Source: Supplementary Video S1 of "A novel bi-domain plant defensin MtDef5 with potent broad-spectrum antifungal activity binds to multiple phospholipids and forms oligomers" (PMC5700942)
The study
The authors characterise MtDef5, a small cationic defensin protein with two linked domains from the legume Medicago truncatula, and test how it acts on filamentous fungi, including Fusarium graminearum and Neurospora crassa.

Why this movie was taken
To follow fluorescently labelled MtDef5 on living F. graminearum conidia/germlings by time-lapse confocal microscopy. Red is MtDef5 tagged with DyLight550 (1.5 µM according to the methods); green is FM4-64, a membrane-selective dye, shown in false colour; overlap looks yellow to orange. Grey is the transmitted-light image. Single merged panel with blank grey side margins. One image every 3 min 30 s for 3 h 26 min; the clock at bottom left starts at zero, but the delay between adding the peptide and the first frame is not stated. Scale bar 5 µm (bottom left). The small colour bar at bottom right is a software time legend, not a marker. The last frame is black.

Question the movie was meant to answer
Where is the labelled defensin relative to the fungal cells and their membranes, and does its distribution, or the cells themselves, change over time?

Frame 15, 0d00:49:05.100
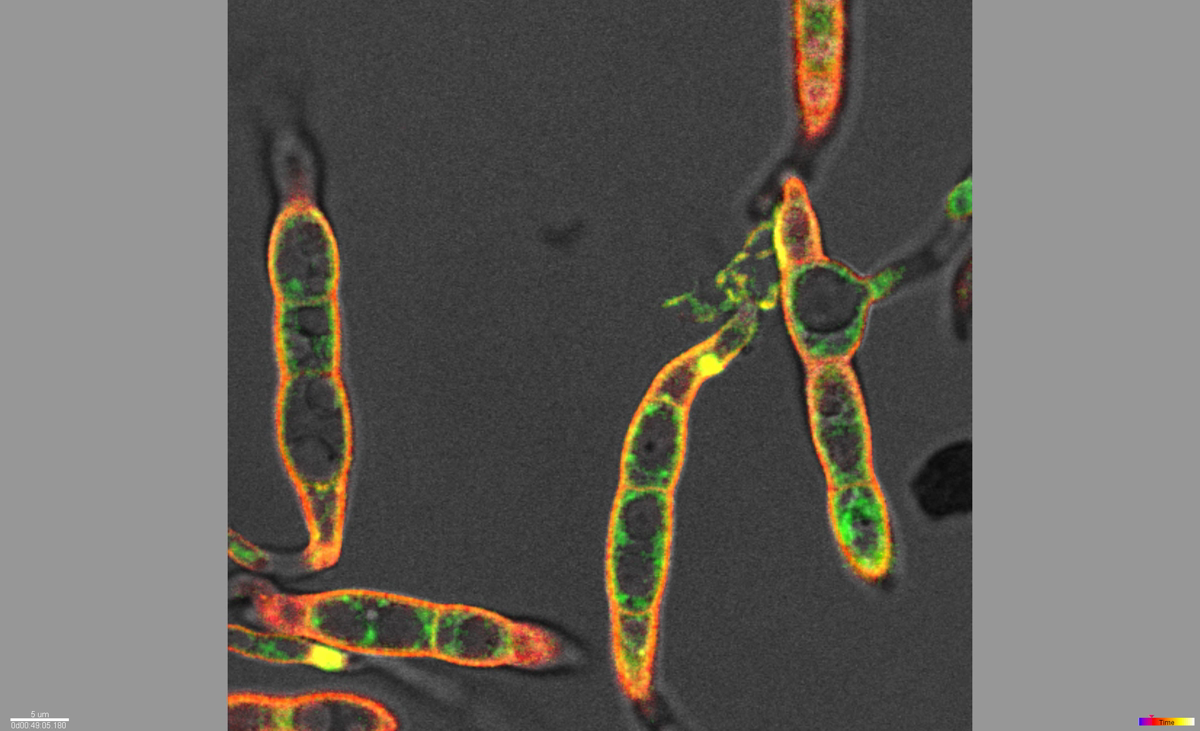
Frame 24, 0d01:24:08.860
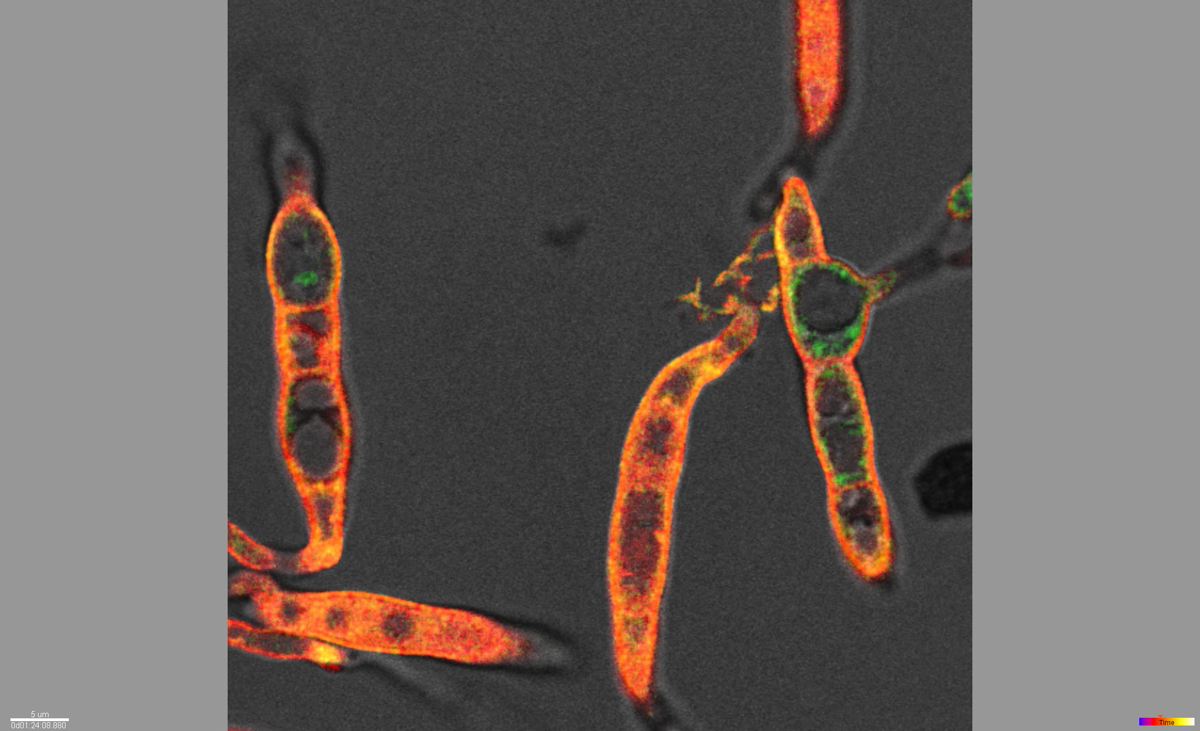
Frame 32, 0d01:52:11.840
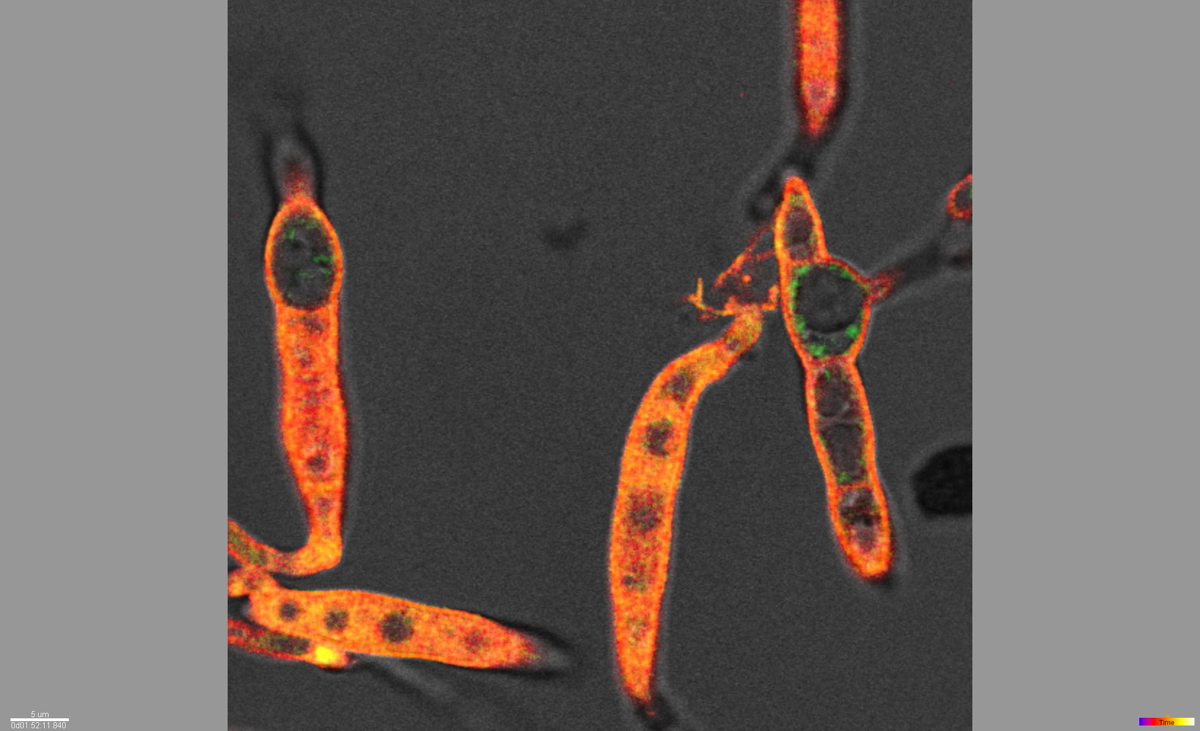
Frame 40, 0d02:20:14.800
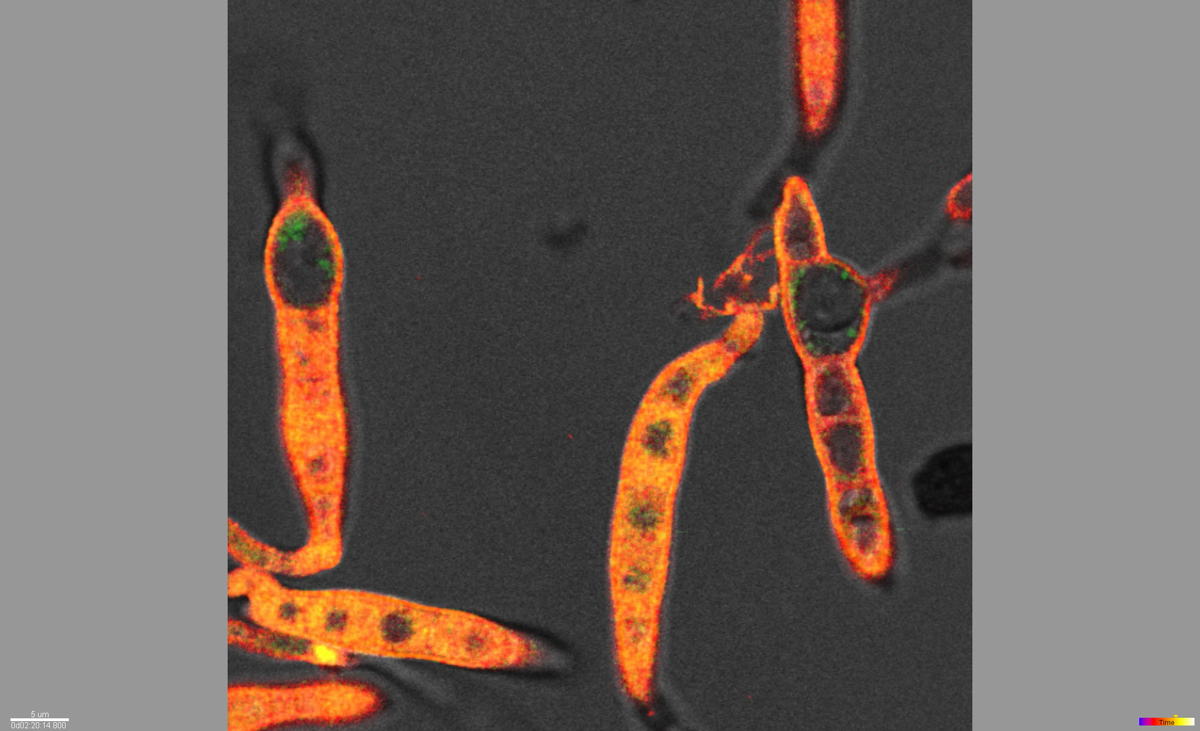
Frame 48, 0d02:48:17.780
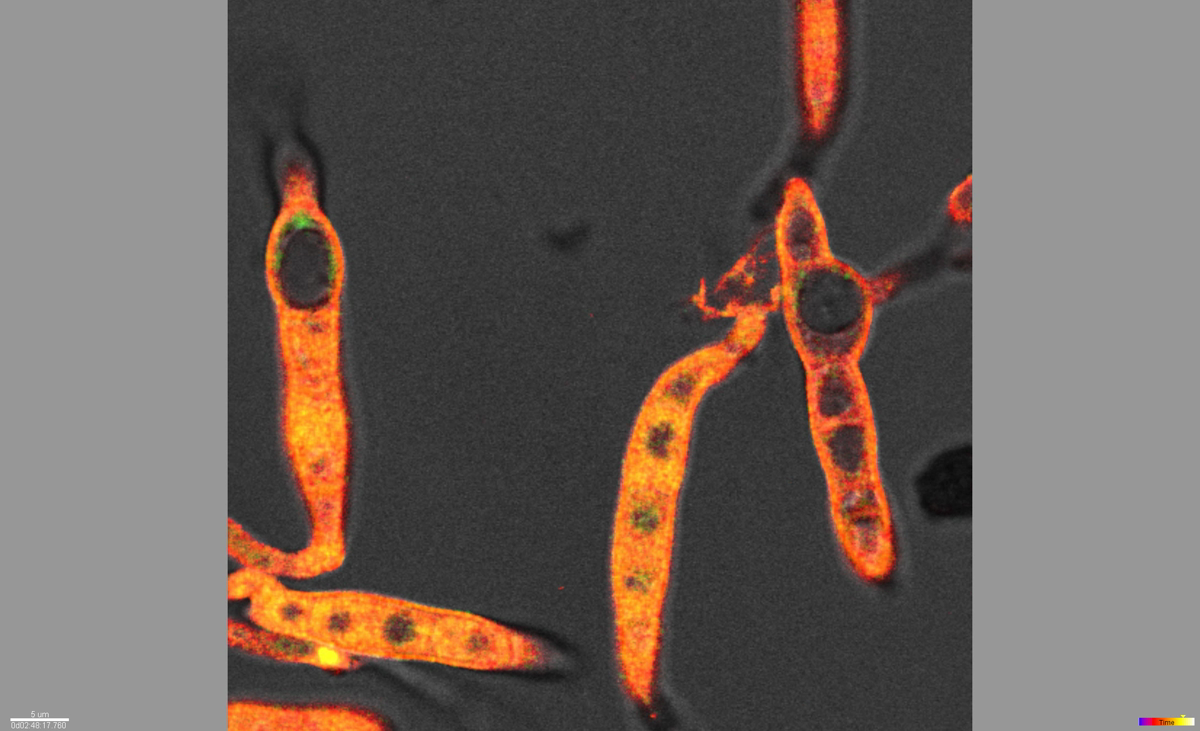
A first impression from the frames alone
Vacuoles in two neighbouring compartments vanish in the same interval, although the compartments admitted MtDef5 at different times. Seen: the second compartment takes up MtDef5 by about frame 22 and the third only by about frame 27. The dark vacuoles in both are still present at frame 30 and gone at frame 32, leaving near-even peptide on both sides. The end compartment beyond the next septum is unaffected. Established: fungal septa have pores that can be plugged or open. Inference: tonoplast rupture may have spread across this septum, for example by released vacuolar hydrolases, protons or ions passing through a pore, or by sudden pressure loss. A fixed delay after plasma-membrane breach would not give simultaneous loss. The notes treat vacuole loss as one compartment's step and do not ask about this coupling.

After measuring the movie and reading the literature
Two neighbouring fungal compartments lose vacuoles almost together
In one Fusarium spore treated with a plant defensin, two neighbouring compartments that let the peptide in about 10–20 minutes apart lost their vacuoles in the same 7-minute gap, but most other neighbours did not, and no link between them has been shown.

The idea that vacuole rupture spreads across a septum could not be tested directly here, and the replication test that could be run went against it. Of seven adjacent pairs scored, two lost vacuoles in the same sampling gap, and only one of those had taken up peptide at different times.

That one case is real. In the left conidium, peptide enters the second compartment (c2) at 1:10–1:17 and the third (c3) mainly at 1:28–1:35. Both hold vacuoles at 1:45, seen as peptide-free areas and as bright bodies in transmitted light. At 1:52 only wrinkled remnants are left and peptide fills the space. Compartment c1 is unchanged. Registration is within 0.2 pixel and other cells keep their sharpness. c3 thins slightly and the c1/c2 septum shifts slightly toward c2, as a loss of pressure would give, but rupture alone would do this.

The timing is coarser than it looks. The file repeats frames and lacks others, so the event falls in a seven-minute gap with an image missing. Which compartment failed first is unknown. The foot compartment also brightened, so the event may not have been confined to this pair.

In the centre conidium two compartments also share a gap, but peptide entered both at about that time. In the horizontal conidium two neighbours failed more than ten minutes apart. c1 outlasted c2 by over 80 minutes. The floating bottom cell, judged by eye, also failed one side at a time. In Video S3 two ruptures left their neighbours unchanged, although one neighbour had no clear vacuole and the other had not filled with peptide. My earlier shuffle test (P = 0.08) left out one-sided pairs and carries little weight.

A fixed delay after uptake does not fit c2 and c3. Two compartments reaching a damage threshold within minutes of each other does, and I think it more likely than coupling. This is inference.

The source paper reports that vacuoles enlarge and burst, and Fig. 4A shows this conidium before and after. Neither it nor Supplementary Fig. S3 compares neighbours. The large c3 vacuole did not enlarge beforehand. Papers opened show septa limiting damage and bending under pressure after wounding, not coupled vacuole rupture. Second-scale imaging of a tonoplast marker across many septa, with Woronin-body mutants, would decide it.

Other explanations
1. Coupling across this septum by pressure or solutes (about 25%). For: one pair with different uptake and same-gap loss; slight c3 thinning and septum shift toward c2. Against: 5 of 7 scorable pairs do not share a gap; the other sharing pair (m1/m2, frames 21->22) also took up peptide at about that time, so common entry explains it; shape changes follow rupture whether coupled or not; no pore is visible.

2. A shared outside disturbance in the missing image (about 7%). Against: c1 and other conidia did not move or blur.

3. Focus, drift, scaling or splice artefact (about 3%). Against: sub-pixel registration, sharpness unchanged elsewhere, remnants visible, never reversed. Duplicated frames do give false precision.

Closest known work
Nearest: PMC5700942 (source, opened): same fungus, peptide and vacuole burst. Left as new is only the unreplicated same-gap loss in one neighbouring pair.
PMC3549957 (PAF26, opened): peptide collects in vacuoles that expand, and passage to the cytoplasm coincides with death; neighbours not treated in the passages read.
PMC6078979 (azoles on A. fumigatus, opened): hyphal compartments die successively and septa improve survival by sealing damaged ones; no vacuole coupling in the passages read.
PMC5745230 (Woronin bodies, opened): wounding bends the septum toward the injured cell and pores are plugged; a possible pressure route, without vacuole rupture.
Abstract only: PMC3853197, PMC5656841. My searches found no report of same-time vacuole rupture on both sides of a septum; they were limited to open abstracts and titles.

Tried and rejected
Focus or drift: rejected. Duplicates and missing time points: found; no splice at the event. Replication: 2 of 5 pairs in S1 and 0 of 2 in S3. Shuffle test: 2 of 4 pairs against 0.57 expected, P = 0.08. It left out pairs in which only one side burst, which favours coupling, and it included tip compartment hD, which I have since dropped because its red falls as the tip retracts or leaves focus; hC and hD losses appeared to fall in consecutive gaps. I no longer lean on that P value. Misplaced kymographs of the horizontal and bottom cells were not used. Dye equalisation as a pore test: red saturates and green stays uneven, so it decides nothing. The foot compartment and the centre conidium's tip were unscored because a pale vacuole persists.

